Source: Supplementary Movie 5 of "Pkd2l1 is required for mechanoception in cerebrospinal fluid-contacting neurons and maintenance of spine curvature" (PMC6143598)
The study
The authors examine how cerebrospinal fluid (CSF) moves in the central canal of the embryonic zebrafish spinal cord, and whether CSF-contacting neurons (CSF-cNs), which extend an apical process into the canal, sense it. They use live imaging, mutants and electrical recording.

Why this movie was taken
It shows CSF-cNs in a homozygous cfap298(tm304) mutant, in which cilia are present but their motility is impaired; a wild-type embryo was filmed separately for comparison. The embryo is 24-26 h post-fertilization, embedded in agarose and paralyzed with α-bungarotoxin. The transgene pkd2l1:GCaMP5G labels CSF-cNs with a calcium sensor (shown in grey, brighter when calcium rises). Single panel, spinning disk confocal, acquired at 4 Hz and played 5x faster than real time. No clock is printed; many frames in the file are repeats. Scale bar 20 µm. The orientation of the embryo is not labelled.

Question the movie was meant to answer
What does the calcium signal of individual CSF-cNs do over time in an embryo with impaired cilia motility?

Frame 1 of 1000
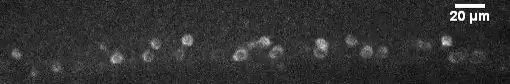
The CSF-cNs seen here are GABAergic sensory neurons bordering the central canal, each normally sending a short apical process into the fluid. In wild-type embryos of this age, motile cilia, mostly on ventral floor-plate cells, beat to drive CSF in opposite directions dorsally and ventrally. Work elsewhere shows that Pkd2l1, a cation channel enriched in these neurons, carries much of their spontaneous activity; channel openings can depolarize them and bring in calcium, which GCaMP5G reports. Here the cfap298 mutation leaves cilia present but poorly motile, so the movie asks whether the neurons stay active when ciliary drive is impaired. α-Bungarotoxin blocks neuromuscular transmission, removing the muscle contractions that would bend the cord and move CSF.

Roughly twenty CSF-cN somata, each several micrometres across, form a loose, staggered band over about 300 µm of cord, so the mutant still has CSF-cNs expressing the sensor. Several have a bright rim and dimmer centre, probably because GCaMP is largely excluded from the nucleus. The canal and cilia are unlabelled, and apical processes are not clearly resolved. Some somata are brighter than their neighbours, but this could reflect higher calcium, more sensor or better focus. One frame therefore cannot tell which neurons are active; that requires each cell's brightness to change against its own baseline.

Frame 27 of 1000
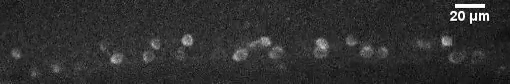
The CSF-cNs stay near their calcium baselines over this interval, which covers at most about 6.5 s of real time. No soma brightens on its own, and the same cells remain bright or dim throughout. Bright and faint somata alike lose about 4-5% of their signal together. A fade shared this evenly is more likely bleaching of the sensor than a fall in calcium in every cell at once, so later changes have to be judged against a sloping baseline. The stable ranking suggests that the differences between neighbours are mostly steady ones, such as sensor level, depth in the optical section or resting calcium.

A burst of channel openings or spikes large enough to load a soma with calcium should have spanned several acquired images: in larval CSF-cNs, GCaMP5G transients decay with a time constant of about 1.2 s [PMC4786674]. Small or brief calcium entries could still be hidden in the noise. The somata also hold their positions, as expected with neuromuscular transmission blocked, so a later rise confined to one cell could be read as calcium rather than movement. A quiet stretch this short does not show that impaired cilia motility silences these neurons, since spontaneous events can be separated by many seconds.

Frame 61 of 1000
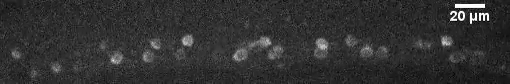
Most CSF-cNs remain near baseline over at most another 8.5 s, but one moderately bright, ring-shaped soma possibly has a small calcium rise. For at most 2-3 s near the end of the interval its signal climbs about 10-12%, while most somata elsewhere in the row do not rise. Its closest neighbour drifts up slightly at the same time, and a shift of the cord begins as the interval ends, so a small focus change is not excluded. A weak calcium entry through a few Pkd2l1 openings would look like this, at the limit of what the sensor shows here.

The other somata keep their brightness ranking and continue to fade together by a few percent, which fits bleaching. In the faintest cells, such as the ring-shaped somata at one end of the row, the signal is close to background, so small calcium entries there could easily be missed.

No large transient has appeared in up to about 15 s. That is compatible with reduced drive when cilia motility is impaired, but also with sparse spontaneous firing, and only a longer record and the wild-type comparison could separate these.

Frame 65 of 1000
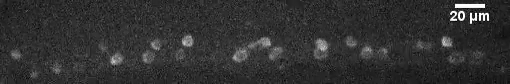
The whole row of CSF-cNs begins to shift together, by a fraction of a micrometre in at most 1 s. Because every soma moves in the same direction, the tissue or the mount has moved a little; no single neuron has responded. With neuromuscular transmission blocked, muscle contraction is an unlikely cause. The shift is small beside a soma, but it can slightly change how each cell is cut by the optical section.

No CSF-cN shows a calcium rise that stands out during the shift. The soma that possibly rose just before is back near its earlier level, so any calcium entry there was brief.

The sensor's distribution within these cells survives the movement. In one mid-row CSF-cN, the cytoplasm stays brighter at a tapered pole than around the dim centre, which probably reflects thicker cytoplasm beside an off-centre nucleus, perhaps where a process leaves the soma. The faint bridge reaching from near this cell to its neighbour also persists. It could be a GCaMP-filled process or a partly out-of-focus cell, and nothing identifies it as an apical process contacting the CSF.

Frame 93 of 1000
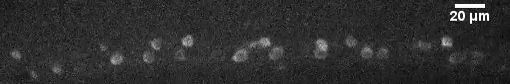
The CSF-cNs hold their resting calcium over at most another 7 s, and no soma shows a rise followed by the decay expected of GCaMP5G. The common shift of the row finishes within the first 2 s or so, after about half a micrometre in all, and the somata then stay in place. The largest apparent change is in a faint CSF-cN near the middle of the row. It dims slightly and then looks more ring-like at the end, but its brightness wavers by about this much throughout, so it is best read as noise in a weakly labelled cell.

Bright and faint somata all dim by about 5% over this stretch. Such a shared loss is better explained by bleaching, helped perhaps by the small change in position, than by calcium falling in every neuron at once. Closely apposed neighbours do not rise individually or together, so nothing here points to a shared stimulus driving the group. Weakened CSF flow could contribute by giving the apical processes less mechanical input, but this recording measures neither flow nor channel opening. Sparse spontaneous activity remains an equally good explanation for these cells at this point.

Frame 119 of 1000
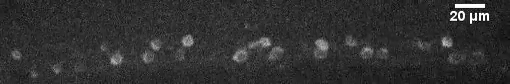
One CSF-cN near an end of the row possibly has a small, brief calcium rise at the start of this interval: its whole soma brightens by about 12% and returns to its earlier level within at most 2-3 s. Its nearest neighbours do not follow and the row is no longer shifting, so a local calcium entry is plausible, although the rise is only a little above the noise. The remaining somata stay at rest over at most 6.5 s.

The faint mid-row cell that had looked more ring-like is diffuse again, which supports reading that change as noise. A dimmer CSF-cN beside one of the brightest somata keeps its signal weighted to the same side while its texture flickers, so this probably reflects thicker cytoplasm around an off-centre nucleus rather than local calcium entry.

Since the start, the somata have lost about 10% of their signal in step, which fits bleaching and could mask a very slow calcium rise but not a fast one. Large transients are absent so far in some twenty neurons over up to 29.5 s. Reduced mechanical drive to the apical processes could contribute, but a low intrinsic rate of Pkd2l1 opening would look the same, and openings too small to load the soma would go unseen.

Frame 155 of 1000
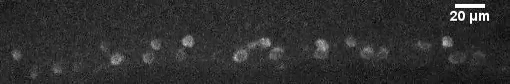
The CSF-cNs stay at resting calcium over at most another 9 s, with no soma showing a sustained rise and decay. In one moderately bright CSF-cN, the signal briefly concentrates along one side and then spreads more evenly around the soma, while its two nearest neighbours stay steady. The whole cell does not brighten as this happens, and its texture varies as much between other moments, so noise and compression explain it better than local calcium entry. A large entry would probably have spread through such a small soma and raised its overall signal.

Over up to about 38.5 s, no readable soma has produced a large transient. The faintest somata also remain visible, so they have not simply drifted out of the section, although they are slowly losing signal along with the rest of the row. Detectable transients are therefore small or rare in the readable cells so far, but the record does not show whether weak ciliary drive or low intrinsic Pkd2l1 activity is responsible.

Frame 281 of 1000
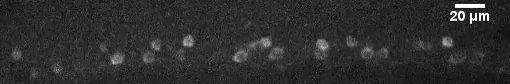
The CSF-cNs show no resolved calcium transient over this longer stretch of at most 31.5 s, bringing the record to about 70 s. Each readable soma keeps a whole-cell signal within a few percent of its own baseline throughout, so large transients, even ones lasting only a couple of seconds, can be excluded. Rises under about 10% could still be lost in noise.

One bright CSF-cN stays brighter at the same edge of its soma while the fine texture changes, and its whole-cell signal does not climb. This persistence fits an uneven cytoplasmic volume around the nucleus better than repeated local calcium entry. A brief bright speck in its neighbour does not spread or last, so it is probably noise.

The faintest somata come closer to background by the end, but bright somata lose a few percent over the same stretch too. The shared decline fits continued slow bleaching better than calcium falling in particular cells. Steady resting calcium remains compatible with weakened mechanical drive, but does not show that Pkd2l1 channels are silent.

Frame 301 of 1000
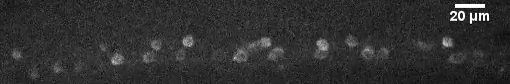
The CSF-cNs remain at resting calcium over at most another 5 s, bringing the record to about 75 s. A large transient with GCaMP5G's slow decay should have been caught in the brighter somata, and none shows one.

In a closely apposed pair, the brighter CSF-cN keeps its lead over its dimmer neighbour. Its cytoplasmic texture reshuffles from moment to moment without a whole-cell rise, so local calcium entry is not needed to explain it. The dimmer cell stays ring-like and does not brighten either.

The shared fade has nearly levelled off. Since the first frame, bright and faint somata have each lost about 12-17% of their signal, and in this interval none falls further by a measurable amount. Fast early loss that then slows, equal across cells of different brightness, fits bleaching of part of the sensor. The quiet is still compatible with reduced mechanical input to the apical processes, but occasional Pkd2l1 openings could go undetected at the soma.

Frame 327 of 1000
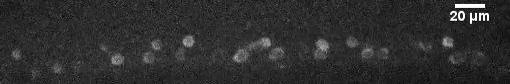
The CSF-cNs keep their calcium at rest over at most another 6.5 s, bringing the record to about 81.5 s. No soma has a clear whole-cell rise and decay.

In the mid-row CSF-cN with the tapered pole, that pole becomes roughly 10% brighter soon after the start and stays so for most of the interval, at most about 5 s, while the rest of the soma rises little or only for a moment. A local calcium entry near the base of a process would be an interesting reading, but a slight change in how the section cuts this thick pole could produce the same signal. No decay like that of a transient follows, so the change stays ambiguous. The bridge toward its neighbour stays in place and steady, so it is a real GCaMP-filled structure. At a few micrometres across, it looks thick for an axon, so a dim or partly out-of-focus CSF-cN is perhaps likelier than a process.

The continued quiet in the other somata remains compatible with weak mechanical drive, without ruling out sparse Pkd2l1 openings below detection.

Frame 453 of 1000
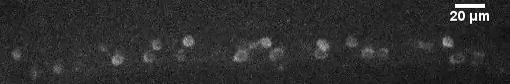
One of the brightest CSF-cNs probably has a modest calcium transient about two thirds of the way through this interval of at most 31.5 s. Its whole soma brightens by about 12-15% over at most 4 s, then returns to its earlier level within roughly the next 5 s. The rise fills the cell, the row is not shifting, and the faint CSF-cN just beside it stays flat, so calcium entry in this one neuron explains it better than movement, focus or stray light. The small amplitude could mean a few spikes or Pkd2l1 openings, or a cell whose high resting signal leaves less room for a relative rise.

The other readable somata stay at rest, so nothing suggests a common stimulus. One moderately bright CSF-cN shifts from an evenly filled to a more one-sided signal and back toward a rim, but its overall brightness barely changes, so noise over a thin cytoplasmic shell explains this better than calcium entry.

Baselines are now nearly level, which argues against bleaching or focus drift hiding activity. If the transient is real, impaired cilia motility does not abolish calcium activity in these neurons; what opened the channels is not visible here.

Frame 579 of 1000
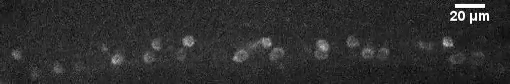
The CSF-cNs remain at resting calcium over at most another 31.5 s, bringing the record to about 144.5 s. No soma shows a transient or settles at a new level, and the bright CSF-cN that probably had a modest transient earlier does not repeat it.

In the closely apposed pair, the brighter CSF-cN repeatedly shows its strongest signal near the border with its dimmer neighbour. The spot shifts and softens without lifting the whole soma, and the neighbour does not brighten. Overlapping light from the two cells or thicker cytoplasm there, plus noise, explains this better than calcium entering at their contact.

The steady baselines imply that calcium removal matches any resting influx. Long silences in every readable cell make frequent, large somatic transients unlikely, as expected if poorly motile cilia deprive the apical processes of mechanical input. Low intrinsic Pkd2l1 activity would look the same without the wild-type comparison.

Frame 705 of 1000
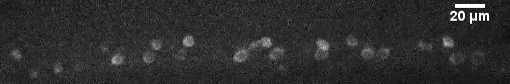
The CSF-cNs stay at resting calcium over at most another 31.5 s, bringing the record to about 176 s, and again no soma shows a transient or a new baseline. Rises of a few percent would not stand out from the noise.

One of the brightest CSF-cNs is filled almost evenly, with no lasting dim centre like that of its ring-shaped neighbours. Its fine texture reshuffles while the whole-cell signal holds. The even filling perhaps means the optical section passes through cytoplasm above or below the nucleus, or that some sensor enters the nucleus. The cell is not displayed at full brightness, so saturation is unlikely to be hiding a large calcium rise.

A steady bright soma could reflect abundant sensor or a high resting calcium level held by balanced influx and extrusion. Neither identifies whether weak ciliary drive or low intrinsic Pkd2l1 activity keeps these neurons mostly quiet.

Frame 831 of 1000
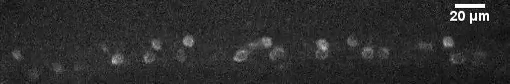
The CSF-cNs remain at resting calcium over at most another 31.5 s, bringing the record to about 207.5 s. No soma has a resolved transient in this stretch or settles at a higher level.

The CSF-cN with the tapered pole keeps its rim and dim centre, and the rounder neighbour stays more evenly filled. The bridge between them varies in texture but looks more consistently joined to the rounder cell, with a fainter gap before the tapered one. It could be a thick process of that neighbour or a dim third cell. No signal travels along it, so nothing suggests calcium spreading between the two.

Two of the faintest somata near one end look weaker at the close, which noise, slow bleaching or a slight focus change could explain. Sustained quiet fits reduced ciliary drive, but does not establish it as the cause.

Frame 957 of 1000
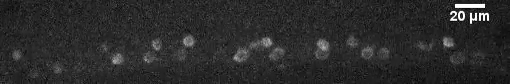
One CSF-cN now fires the largest calcium transient of the record, and fires it twice. It is the usually dimmer soma beside a ring-shaped neighbour. Its whole soma brightens by about 70% within at most 2 s, overtaking the neighbour, and falls most of the way back over at most 4 s. Before it reaches baseline the signal climbs again, more slowly, to nearly 50% above rest, and then returns to rest. The whole episode lasts at most about 15 s. A fast rise followed by a slower, exponential-like fall is what calcium entry and removal look like through GCaMP5G, and the somata hold still meanwhile, so noise or focus cannot account for it. The sharp first rise could be a burst of spikes; the slower second one perhaps more spread-out firing or channel openings.

The touching neighbour and the other readable somata stay at rest, which argues against a shared stimulus, whole-cord movement or strong coupling between these cells. The activity was probably spontaneous, perhaps started by Pkd2l1 openings that depolarized the cell. It shows that impaired cilia motility does not abolish calcium activity in these neurons: over up to about 239 s, detectable events are rare rather than absent.

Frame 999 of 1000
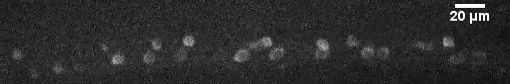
The CSF-cNs are all at resting calcium over this last stretch of at most 10.5 s, with no new clear transient. The soma that fired the double transient stays at or below the level of its ring-shaped neighbour and does not flare again, so that activity was an isolated episode rather than the start of sustained firing. In the closely apposed pair, the brighter cell is again strongest at its border with the dimmer one. The dimmer cell flickers up by about 10% for at most 1-2 s, no more than noise can produce here. The border spot has lasted for minutes without a clear rise in either soma, which supports overlapping light or thicker cytoplasm.

Over up to about 250 s, some twenty mutant CSF-cNs kept mostly steady calcium. The exceptions were one clear double transient in a single soma, one modest transient in another, and two small early rises near the noise limit. Large somatic calcium events are therefore rare here, but not abolished. Weak CSF flow providing little mechanical input to the apical processes could explain this. Attributing it to cilia still requires the wild-type comparison, and Pkd2l1 openings too small to load the soma may continue unseen.

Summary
CSF-cNs border the central canal and normally extend an apical process into the CSF. Work elsewhere shows that Pkd2l1 channels carry much of their spontaneous activity, and openings that depolarize the cell can raise the calcium reported by GCaMP5G. In this paralyzed cfap298 mutant, impaired cilia should provide little flow-related drive, although neither flow nor cilia are visible.

About twenty CSF-cNs kept mostly steady calcium for at most 250 s. Two somata possibly had small rises of about 12% within the first 26 s, near the noise limit. Around 101-105 s, one of the brightest probably had a modest transient of about 12-15%. At about 211-226 s, a usually dim soma fired a clear double transient, first about 70% and then nearly 50% above rest, while the cell beside it stayed flat. All somata faded together by about 15%, mostly early, which fits bleaching. The row shifted once by about half a micrometre, at about 15-18 s, when no large transient occurred. All times are upper limits: the clear transient decays in about 10 file frames, and the 1.2 s decay reported for GCaMP5G in larval CSF-cNs [PMC4786674] would put the true record nearer half this length.

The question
Individual CSF-cNs mostly hold a flat baseline, apart from the slow shared fade. Frames 301, 579 and 999 show the brighter somata at similar levels. The exceptions are the modest single-cell rise around frames 405-419 and the double transient between frames 845 and 905.

The movie answers the descriptive question: large transients are rare but present. Rises under about 10%, and those in faint somata, remain uncertain. In the separately filmed wild-type embryo, about half of the readable somata rise by more than 30%, many repeatedly; by the same measure one soma clearly does so here. That contrast supports reduced activity when cilia are impaired, but two embryos with different sensor brightness cannot establish the cause.

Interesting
First, the double transient stayed in one soma. It could reflect spontaneous Pkd2l1 opening with little ciliary drive, and the steady neighbour gives no sign of strong coupling. I am sure of the event and unsure of its cause. Electrical recording from these cells and cfap298; pkd2l1 double mutants would test it.

Second, the somata lie at staggered levels, perhaps the ventral and dorsolateral CSF-cN populations. In the wild-type movie nearly all active somata lie in one of two rows, which fits reports that ventral cells are the active ones at these stages [PMC7591253]. Here the two main events fell in different rows. The identity is a guess without labelled axes; subtype markers would test whether the loss is mainly ventral.

Third, poor motility may quiet these cells by routes other than flow. In cfap298 mutants the Reissner fibre is already disorganized at 24 hpf [PMC6089837] and the canal is narrowed at 30 hpf [PMC6989091], and embryos without the fibre also have reduced calcium activity in ventral CSF-cNs [PMC7591253]. None of this is visible here. Comparing mutants that lack the fibre but keep motile cilia, while tracking flow in the same embryo, would separate these explanations.

